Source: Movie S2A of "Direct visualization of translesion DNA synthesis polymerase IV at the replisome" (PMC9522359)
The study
The authors reconstitute DNA replication from purified E. coli proteins in a flow cell and watch single molecules by TIRF microscopy. They test what the translesion polymerase Pol IV does when present as replisomes form.

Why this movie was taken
It shows a whole field for a standard Pol III holoenzyme reaction with 200 nM unlabelled Pol IV in the assembly step. Unbound proteins are washed out before a start mix without Pol IV is flowed in. Tailed circular (rolling-circle) DNA templates are fixed to the glass through biotin-streptavidin. White signal is double-stranded DNA stained with SYTOX Orange; proteins are not visible. The red x marks one molecule chosen for analysis. No cells are present. The printed clock runs from 0.0 to 233.1, apparently seconds, about 0.9 s per frame. Scale bar 5 µm, equivalent to 17.5 kb of DNA under flow.

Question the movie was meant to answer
Do DNA molecules in the field change in length over time under this condition, which ones, when and how fast?

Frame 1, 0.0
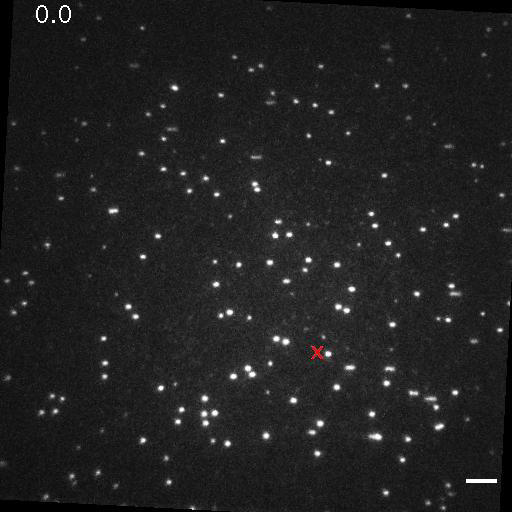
Each spot is a circular DNA template tethered to the glass by the end of its biotinylated tail. In the standard E. coli reaction, DnaB helicase encircles the tail strand and unwinds the circle ahead of Pol III, which copies the leading strand while held on DNA by the β clamp. Each lap pushes out more tail, which primase and lagging-strand Pol III turn into double-stranded DNA. SYTOX Orange reports that duplex, so a working replisome should draw a lengthening line along the flow, while single-stranded stretches would stay largely dark.

Pol IV also binds the clamp but, in other work, synthesizes slowly and can displace Pol III (PMC4564189). Here it was present only during assembly, so the experiment asks whether that early exposure still leaves replisomes able to start and continue.

At clock 0.0 most templates are compact spots, including the bright one beside the x, so they carry little resolvable product. A minority are short streaks sharing one axis, as expected for flow-stretched DNA; the longer ones span roughly 6 kb by the scale bar, or nearer 3–4 kb once the blur that widens even a compact spot is allowed for. These could be early replication products, DNA that was already long, or close neighbours; one frame cannot separate these possibilities, nor show which templates carry a functional replisome.

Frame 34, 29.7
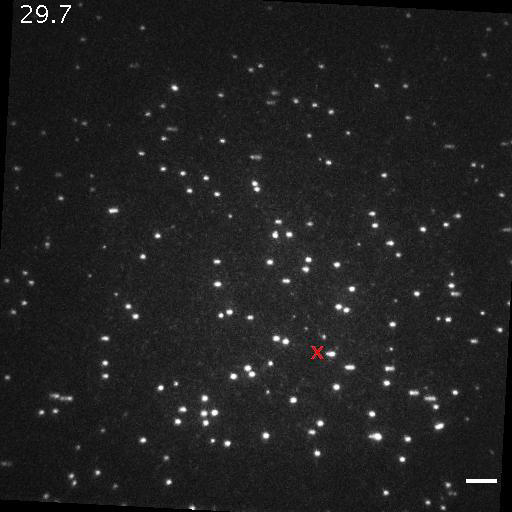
A few templates now carry working replisomes, while most remain inactive. The clearest are two neighbours in a small cluster on the upstream side of the field. They were compact at 0.0 and are drawn out along the flow by about 20 s; by 29.7 the leading one has gained nearly 5 kb and the one behind it 2–3 kb. The marked template starts later: it holds its shape until about 22 s, then its bright body shifts downstream and stretches by perhaps 1–2 kb. A handful of others lengthen marginally, near the resolution limit. Rolling-circle synthesis would do this, with DnaB and Pol III carrying the circle away from its tether as the new tail becomes duplex. Staggered starts suggest that replisomes begin independently, perhaps as start mix arrives or helicase engages.

The streaks visible at 0.0 barely change, so most were probably already long or stalled rather than actively replicating. One compact template near the field's centre vanishes after 25 s, probably through detachment or dye-induced breakage.

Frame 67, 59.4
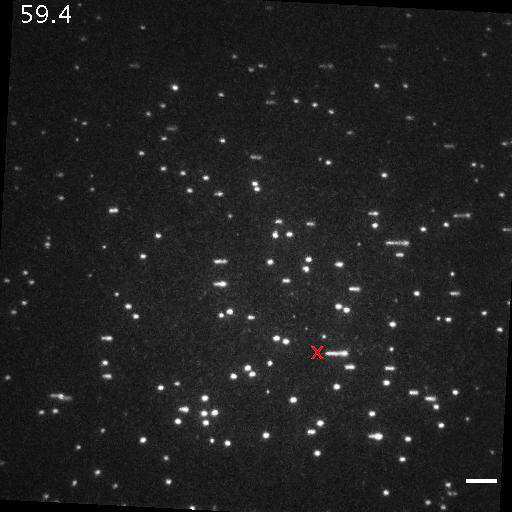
Several more templates now carry working replisomes, and the marked one replicates continuously. Its tethered end stays fixed while the circle end moves downstream, adding roughly 7–8 kb of duplex over 30 s, about 250 bp/s, with no obvious pause. A neighbour farther downstream leaves its lag at about 30–35 s and then lengthens similarly. One template near the field's side margin starts at about 36 s and another, farther downstream, at roughly 40 s; each gains 5–6 kb. A template between the marked molecule and its neighbour instead opens by about 3 kb in under 2 s at 55–57 s, too fast for a fork, so stored DNA was probably released.

In other work, Pol IV extends primers at less than about 45 bp/s (PMC4564189), so the speed here suggests that Pol III is doing most of the synthesis. The staggered starts could reflect variable helicase loading or a slow handover from clamp-bound Pol IV; unlabelled proteins cannot tell these apart.

The leading molecule of the upstream pair grows by about 3 kb and then, between about 55 and 57 s, abruptly loses some 4 kb together with its bright circle end, leaving a dim stub; breakage is likeliest. The molecule behind it keeps lengthening. Most templates remain inactive, and several compact ones disappear, probably by detaching or breaking.

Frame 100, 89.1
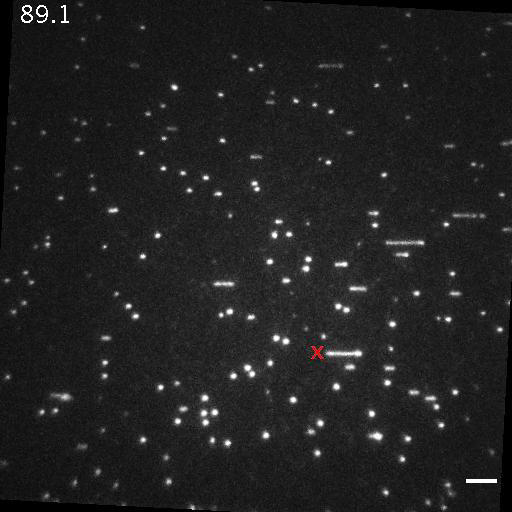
Replisomes on the longest products keep synthesizing, while others work only in short bouts. The marked template gains about 8 kb, averaging 260–270 bp/s. Its downstream neighbour gains 8–9 kb, so roughly 290 bp/s. A molecule farther downstream gains about 8 kb, but nearly pauses from 59 to 76 s and then runs at around 500 bp/s; a pause of that length is well resolved. It now shows a dim break behind its tip, possibly a single-stranded lagging-strand stretch that SYTOX Orange stains poorly. The template near the side margin adds about 5 kb more steadily. This pace still fits Pol III-led forks.

Two shorter products between these and the field's centre grow by 3–4 kb; one largely stops by about 71 s, the other slows by about 85 s. A molecule upstream of centre, which had been lengthening slowly, jumps nearly 4 kb between 68.4 and 69.3 s, then stays fixed. That is about 4 kb/s, so stored DNA released from the glass or a coil is far likelier than a burst of synthesis.

Several streaks collapse to spots near their tethers, favouring DNA breakage there over whole-template detachment. Most compact templates remain inactive.

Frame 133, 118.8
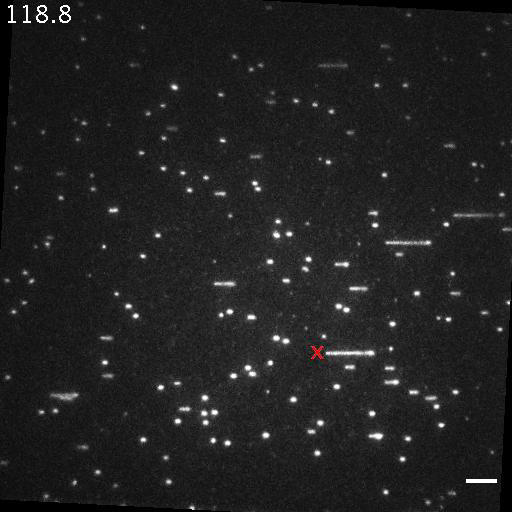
Replisomes no longer advance at one steady pace, although the longest products all still grow. The marked template's tip creeps at roughly 170 bp/s until about 113 s, then gains nearly 3 kb in some 5 s, averaging about 240 bp/s overall. That jump could be a synthesis burst or the release of looped or stuck DNA. Its downstream neighbour adds about 4 kb, mostly by 105–109 s, then nearly pauses, while the farther molecule adds 10–11 kb (about 350 bp/s). The farther molecule's dim stretch travels with its tip, which supports unfinished lagging strand just behind the fork rather than a fixed break. The template near the side margin stops at about 98 s, some 13 kb longer than at the start.

New starts continue: a compact template downstream of the marked one stretches by about 5 kb, clearly from about 92 s, and a few others lengthen slightly. In the upstream pair the bright circle end of the surviving molecule passes over its neighbour's stub and gains about 3–4 kb, so that replisome is still working, more slowly than the main ones.

One template near centre abruptly draws out by about 3 kb at 95 s but is a dimmer spot by 104 s, and the streak beneath the downstream neighbour shortens, both probably by breakage.

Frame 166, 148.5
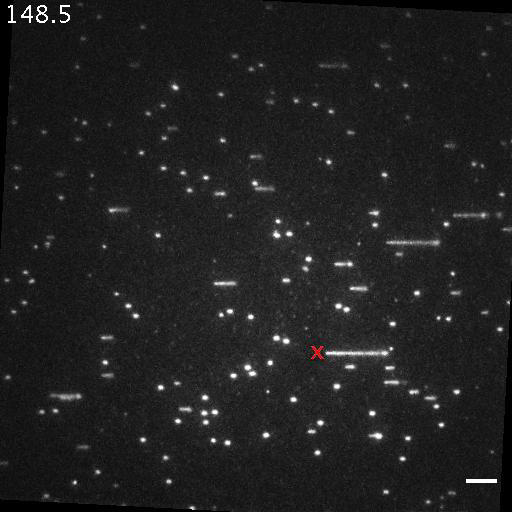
Several replisomes are still working, but unevenly. The marked product gains about 8 kb (roughly 260 bp/s): its tip advances modestly to 133 s, runs at perhaps 450 bp/s to 144 s, then pauses. Its downstream neighbour adds about 5 kb, mostly before 133 s, then almost stops. A later starter downstream of the marked tip lengthens more steadily by about 5 kb, and its faint distal end may be incompletely filled lagging strand.

Two compact templates open abruptly by 5–6 kb, one upstream of centre, most of it between 122 and 124 s, and one farther upstream between about 133 and 139 s. At about 1 kb/s or more, release of stored or stuck duplex is likelier than synthesis alone.

The farthest long product stops growing. Its continuous body retracts by about 3 kb after 133 s and the dim gap widens, while the end of the body brightens into a thick blob. That points to duplex bunching up at the gap's edge, by coiling or sticking to the glass, rather than to lost DNA. Several compact templates vanish, and most others remain inactive.

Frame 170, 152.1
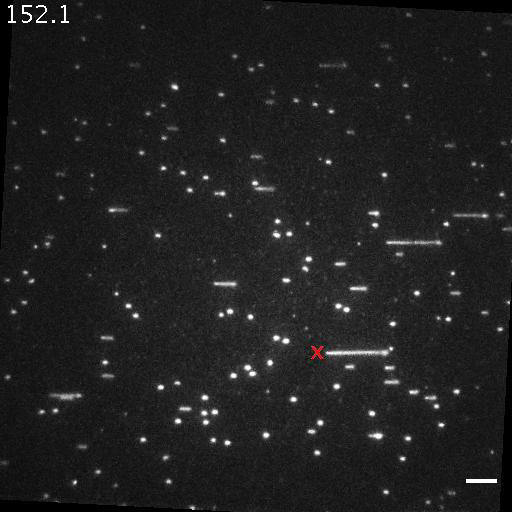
Two partly replicated products abruptly lose their downstream ends, while little synthesis is resolvable in under 4 s. The late starter just downstream of the marked tip loses its faint distal segment, roughly 4 kb, by 149.4. A shorter product between the marked molecule and its downstream neighbour loses about 5 kb, including its brighter end, by 150.3. Both remaining stubs keep their tether. The late starter's stub does not change again, while the other re-extends by about 1 kb within 2 s.

Polymerases do not erase kilobases this quickly, so breakage is the likeliest cause, perhaps at unfilled lagging strand or a dye-induced nick. Each product loses a third or more of its stain and does not regain it, which argues against simple recoil into a compact form, although the small re-extension suggests that one stub recoiled a little as it broke. If the circle left with the lost end, that fork cannot continue. Growth can therefore end through DNA loss as well as replisome stalling.

The marked replisome remains paused within resolution. Its downstream neighbour may have resumed, gaining about 1 kb, but this is near the measurement limit.

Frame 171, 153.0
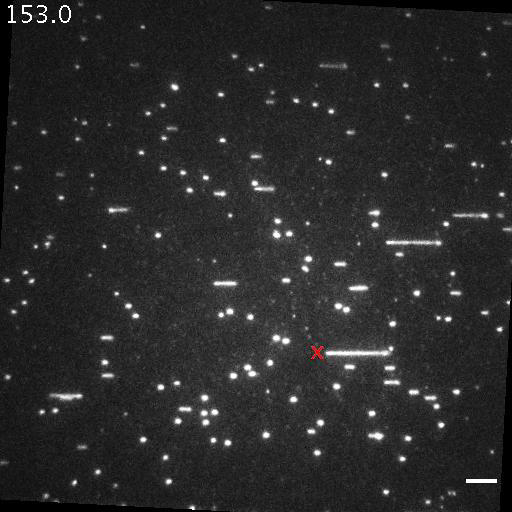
No replisome makes resolvable progress in this single 0.9 s step. Even at the 260 bp/s seen earlier, a fork would add only about 230 bp, too little to resolve on stretched duplex, so unchanged lengths cannot separate a paused replisome from a working one. The marked product and its downstream neighbour keep their tethered and distal ends in place, and the neighbour's possible resumption gains no further support.

The stubs left by the recent losses stay short, which fits breakage better than a brief recoil that flow would pull out again, though the interval is very short.

The whole field, background included, becomes about a third brighter in one step, across active and inactive templates alike. A shared jump like this probably reflects stronger illumination, so it should not be read as new duplex or gap filling, and brightness before and after it cannot be compared directly. No template visibly starts, breaks or detaches.

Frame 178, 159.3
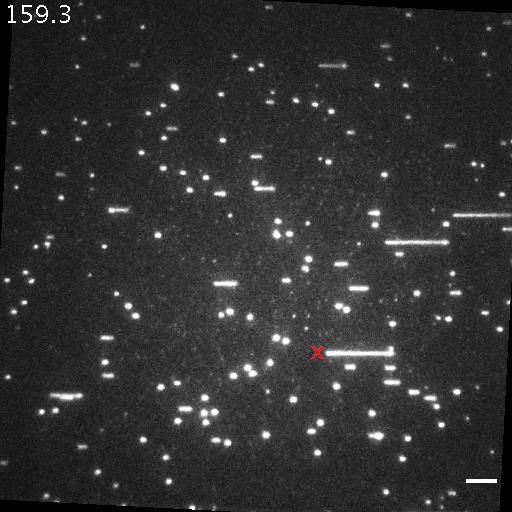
Replisomes on the two main products move again after their pauses. The marked fork gains about 2 kb, mostly between 154 and 157 s (roughly 300 bp/s averaged over the interval), although its tip now meets a neighbouring template, which blurs the endpoint. Its downstream neighbour adds about 4 kb, near 600 bp/s, confirming that it had resumed. In other work such a rate suits a Pol III-led fork and is far too fast for Pol IV (PMC4564189), though some slack DNA may have contributed.

The farthest product's body abruptly fills its former dim gap between 156.6 and 157.5 s, spanning some 12 kb, while its outer end moves only a little, reaching the field edge over the next 2 s. The thick blob at the body's end disappears in the same step. Neither synthesis nor gap filling plausibly makes that much duplex in 0.9 s; bunched or stuck duplex has probably been pulled out. Its earlier retraction therefore looks like reversible compaction rather than breakage, and the wide gap was not necessarily single-stranded DNA.

The late starter's stub does not regrow, and the other broken stub re-extends by at most about 1 kb. Most compact templates remain inactive.

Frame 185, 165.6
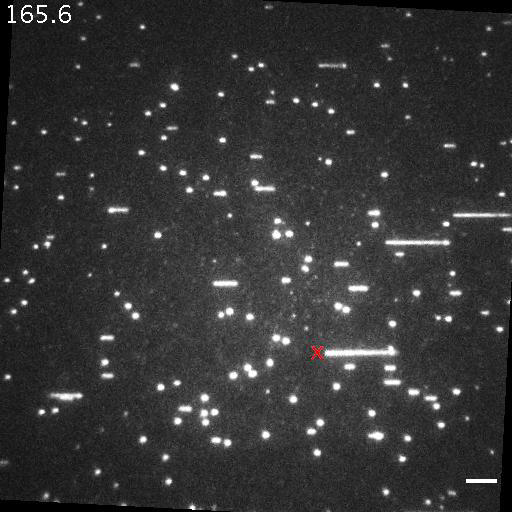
The marked replisome is still synthesizing, but slowly or in short steps: its tip stays near the neighbouring template until about 163 s, then passes it by 165.6. The net gain is about 1.5 kb, roughly 250 bp/s and close to its long-term average. That fits a Pol III-led fork that hesitates and restarts, although the overlap with the neighbour could make smooth progress look stepped. Its downstream neighbour has slowed sharply from the previous interval, adding at most about 0.6 kb, near the measurement limit. A burst followed by a lull suits pausing, or some slack DNA having been released in that earlier burst.

The farthest product stays fully extended to the field edge, supporting lasting release of stored or stuck duplex.

One short streak far upstream, below the long overlapping pair, shrinks to a spot and is nearly gone after about 161 s, probably through breakage. Most other templates do not change, and no new start is resolvable.

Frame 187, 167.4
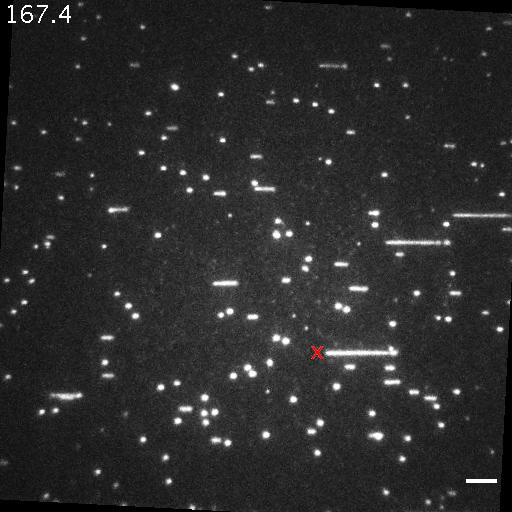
A compact template upstream of the marked molecule, a little nearer the centre of the field, opens into a short streak, while the main replisomes make no resolvable progress. Its upstream end moves little and its downstream end gains roughly 2–3 kb, nearly all between 166.5 and 167.4 s. Even a fast Pol III-led fork would add well under 1 kb in that time, so flow has probably pulled out duplex that was coiled or stuck to the glass. The same template had stretched about as far near 135 s and drawn back by 146 s, which supports reversible coiling over a new fork.

The marked tip and its downstream neighbour shift by no more than a few hundred bp, within error. The neighbour now shows a dim break just behind its tip, possibly unfilled lagging strand or local stain loss. The whole field dims by about a fifth at the same time, but the break falls to nearly half the brightness of the duplex on either side, so the shared dimming does not explain it.

Another upstream template, compact and well away from the main products, dims at 166.5 s and is gone by 167.4 s, probably through breakage or detachment in steps.

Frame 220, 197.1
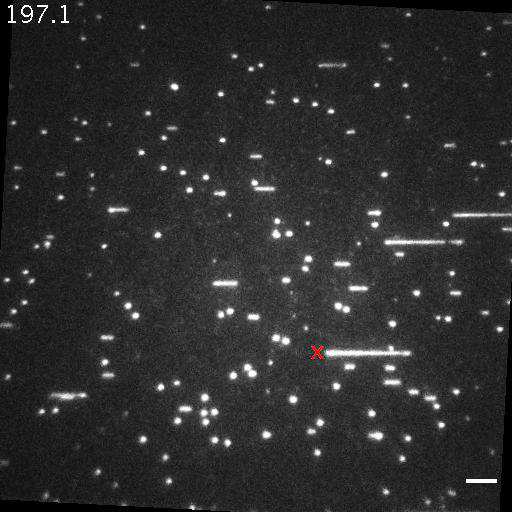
Replisomes on both main products keep working, but in separate bursts. The marked fork gains about 7 kb, nearly all by 182 s and fastest between 173 and 177 s, when some slack DNA may have added to synthesis. It then barely advances, so the roughly 250 bp/s average combines a run with a long near-pause.

Its downstream neighbour does the reverse: it creeps until about 187 s, then adds roughly 4 kb in 10 s (about 400 bp/s), within the range expected for a Pol III-led fork. Its dim break shifts only about 3 kb downstream, mostly late, while the tip gains nearly 7 kb and the duplex beyond the break lengthens from a spot into a streak. The fork has probably moved on, leaving an unfilled lagging-strand gap behind while new Okazaki fragments form ahead. The slow shift may mean that single strand on the tether side is being filled or pulled straighter; local stain loss remains possible.

The long upstream pair extends by about 3 kb. The template that opened at 167.4 stays short, favouring DNA release over an active fork. One compact template between it and the marked molecule dims sharply by 187 s, probably losing DNA by breakage.

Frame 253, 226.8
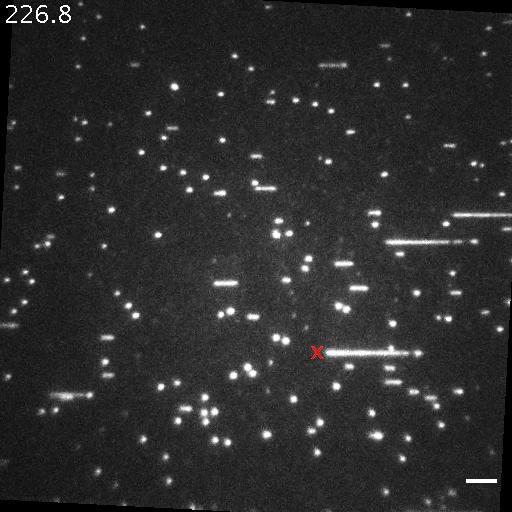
Both main replisomes keep synthesizing, and their lagging strands now appear to trail their forks. The marked molecule gains roughly 7 kb (about 230 bp/s on average), but in steps: it idles until 204 s, extends by nearly 4 kb between 204.3 and 205.2 s, creeps, then adds about 2–3 kb near 217–221 s. The first step, about 4 kb/s, is too fast for a fork, so DNA already made or unwound was probably pulled out at once. A dim gap opens behind the tip in that same step, as if a poorly stained, single-stranded stretch had been held in a loop or coil. The gap then moves downstream as the tip does, suggesting Okazaki fragments are completed a little behind the fork.

Its downstream neighbour gains about 8–9 kb, most by 217 s (around 400 bp/s), then almost pauses. A second dim break now separates its tip from the earlier short segment, favouring successive unfilled stretches, although uneven staining remains possible. These sustained rates still fit Pol III-led forks after early Pol IV exposure.

The long upstream pair extends by 3–4 kb. The broken stub between the marked molecule and its neighbour lengthens by about 2 kb, mainly at 213–219 s, so it may still carry a fork or be releasing slack. Another upstream streak collapses to a spot near its tether by 202 s, probably through breakage; most templates stay inactive.

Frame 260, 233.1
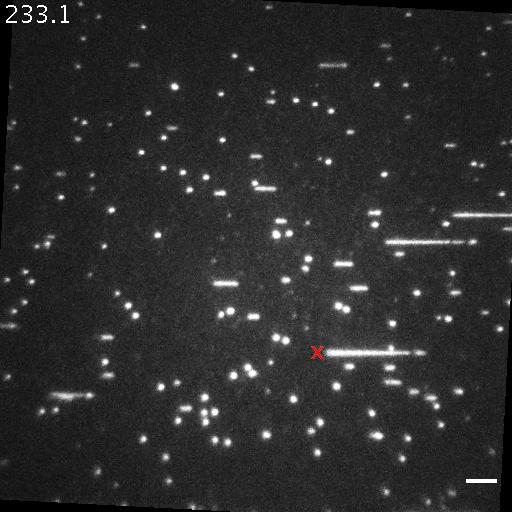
The replisomes on both main products show little secure progress before the movie ends. The marked fork may add about 1 kb, but its distal segment alternates between a spot and a short streak, so flow-driven motion or coiling near the circle is comparable to this gain. The downstream neighbour remains paused, and the dim gaps in both persist, so the lagging-strand stretches there, if unfilled, are not visibly completed.

A template just upstream of the field's centre opens by roughly 1–2 kb around 227.7 s and stays open, more likely released duplex than a new fork.

Over the movie, the marked molecule comes to span about 57 kb. Allowing for its length at the start, it has gained some 52 kb, averaging near 240 bp/s since about 22 s, and its neighbour has gained about 48 kb at a similar pace. Early Pol IV exposure therefore does not prevent some long, probably Pol III-led synthesis. Whether it causes the staggered starts, pauses or many inactive templates needs comparison with fields that lacked Pol IV.

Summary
Each spot is a tethered rolling-circle template. A working replisome unwinds the circle with DnaB, copies it with Pol III on the β clamp, and converts the growing tail into duplex that SYTOX Orange stains and flow stretches. At 0.0 most templates are compact. Replisomes then start out of step: an upstream pair by about 20 s, the marked template at about 22 s, its downstream neighbour at 30–35 s, one near the side margin and one farther downstream at about 36–45 s, and a few later. The marked product grows by bursts and pauses to span about 57 kb by 233.1, and its neighbour about 50 kb. The farthest product's body retracts and thickens after 133 s, then fills its gap in one step at 157.5 and runs off the field edge, too fast for synthesis, so bunched or stuck duplex was probably released. Other products lose their ends, notably one of the upstream pair at 55–57 s and two at 149–150 s, probably by breakage. Dim gaps, possibly unfilled lagging strand, appear behind both main tips by 226.8. Most templates never visibly replicate.

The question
The movie answers this partly. A minority of molecules clearly lengthen. Comparing 0.0, 89.1, 153.0 and 233.1 shows sustained growth of the marked molecule and its downstream neighbour, each near 240 bp/s averaged over its active time, pauses included. The surviving fork of the upstream pair averages only about 100 bp/s, reaching about 24 kb. The template near the side margin gains about 13 kb at roughly 200 bp/s and stops at 98 s. The farthest product grew at roughly 300–350 bp/s until about 119 s, including a long pause, but its later jump is not a replication rate. Many shorter products gain only a few kilobases, some abruptly. The main rates suit Pol III-led forks; in other work Pol IV alone stays below about 45 bp/s (PMC4564189). In the paper's field without Pol IV (Movie S1A), 12–15 of roughly 270 templates exceed about 29 kb by 233 s, against 3 of roughly 180 here. That fits fewer long products after Pol IV exposure, but it is one field each with few molecules. With proteins unseen, the movie cannot show why.

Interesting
1. Dim gaps sit behind the growing tips. The neighbour's gap falls behind as duplex forms beyond it (167.4–197.1), whereas the marked molecule's gap opens in one abrupt step (204.3–205.2) and then moves with its tip. In the paper's longer clip of this molecule, the gap follows the tip until about 300 s and then becomes much shallower. Lagging-strand completion may trail the fork or skip stretches. Similar gaps appear without Pol IV in Movie S1A, so Pol IV is not needed for them. I am fairly sure the gaps are real, less sure they are single-stranded. Labelled SSB, or varied primase, would test this.

2. The two main forks pause and surge at different times: between 167.4 and 197.1 the marked fork runs first and its neighbour later. A shared flow change is therefore unlikely. Forks in Movie S1A also change pace and stop, and in other work E. coli replisomes without Pol IV pause spontaneously, roughly once per 17 kb (PMC10123100), so residual Pol IV is not required. Polymerase exchange or released slack could also contribute. I am fairly sure of the uneven growth, unsure of the cause. Labelled Pol III and Pol IV, with and without Pol IV in assembly, would help.

3. Some products lose kilobases within a second or two, leaving tethered stubs (55–57 and 149–150 s), and one stub later lengthens again by a few kilobases. Breakage at gaps or dye-induced nicks is likely, and would cut short measured product lengths; end losses occur in Movie S1A too. Varying illumination, dye and oxygen scavenging would test it.

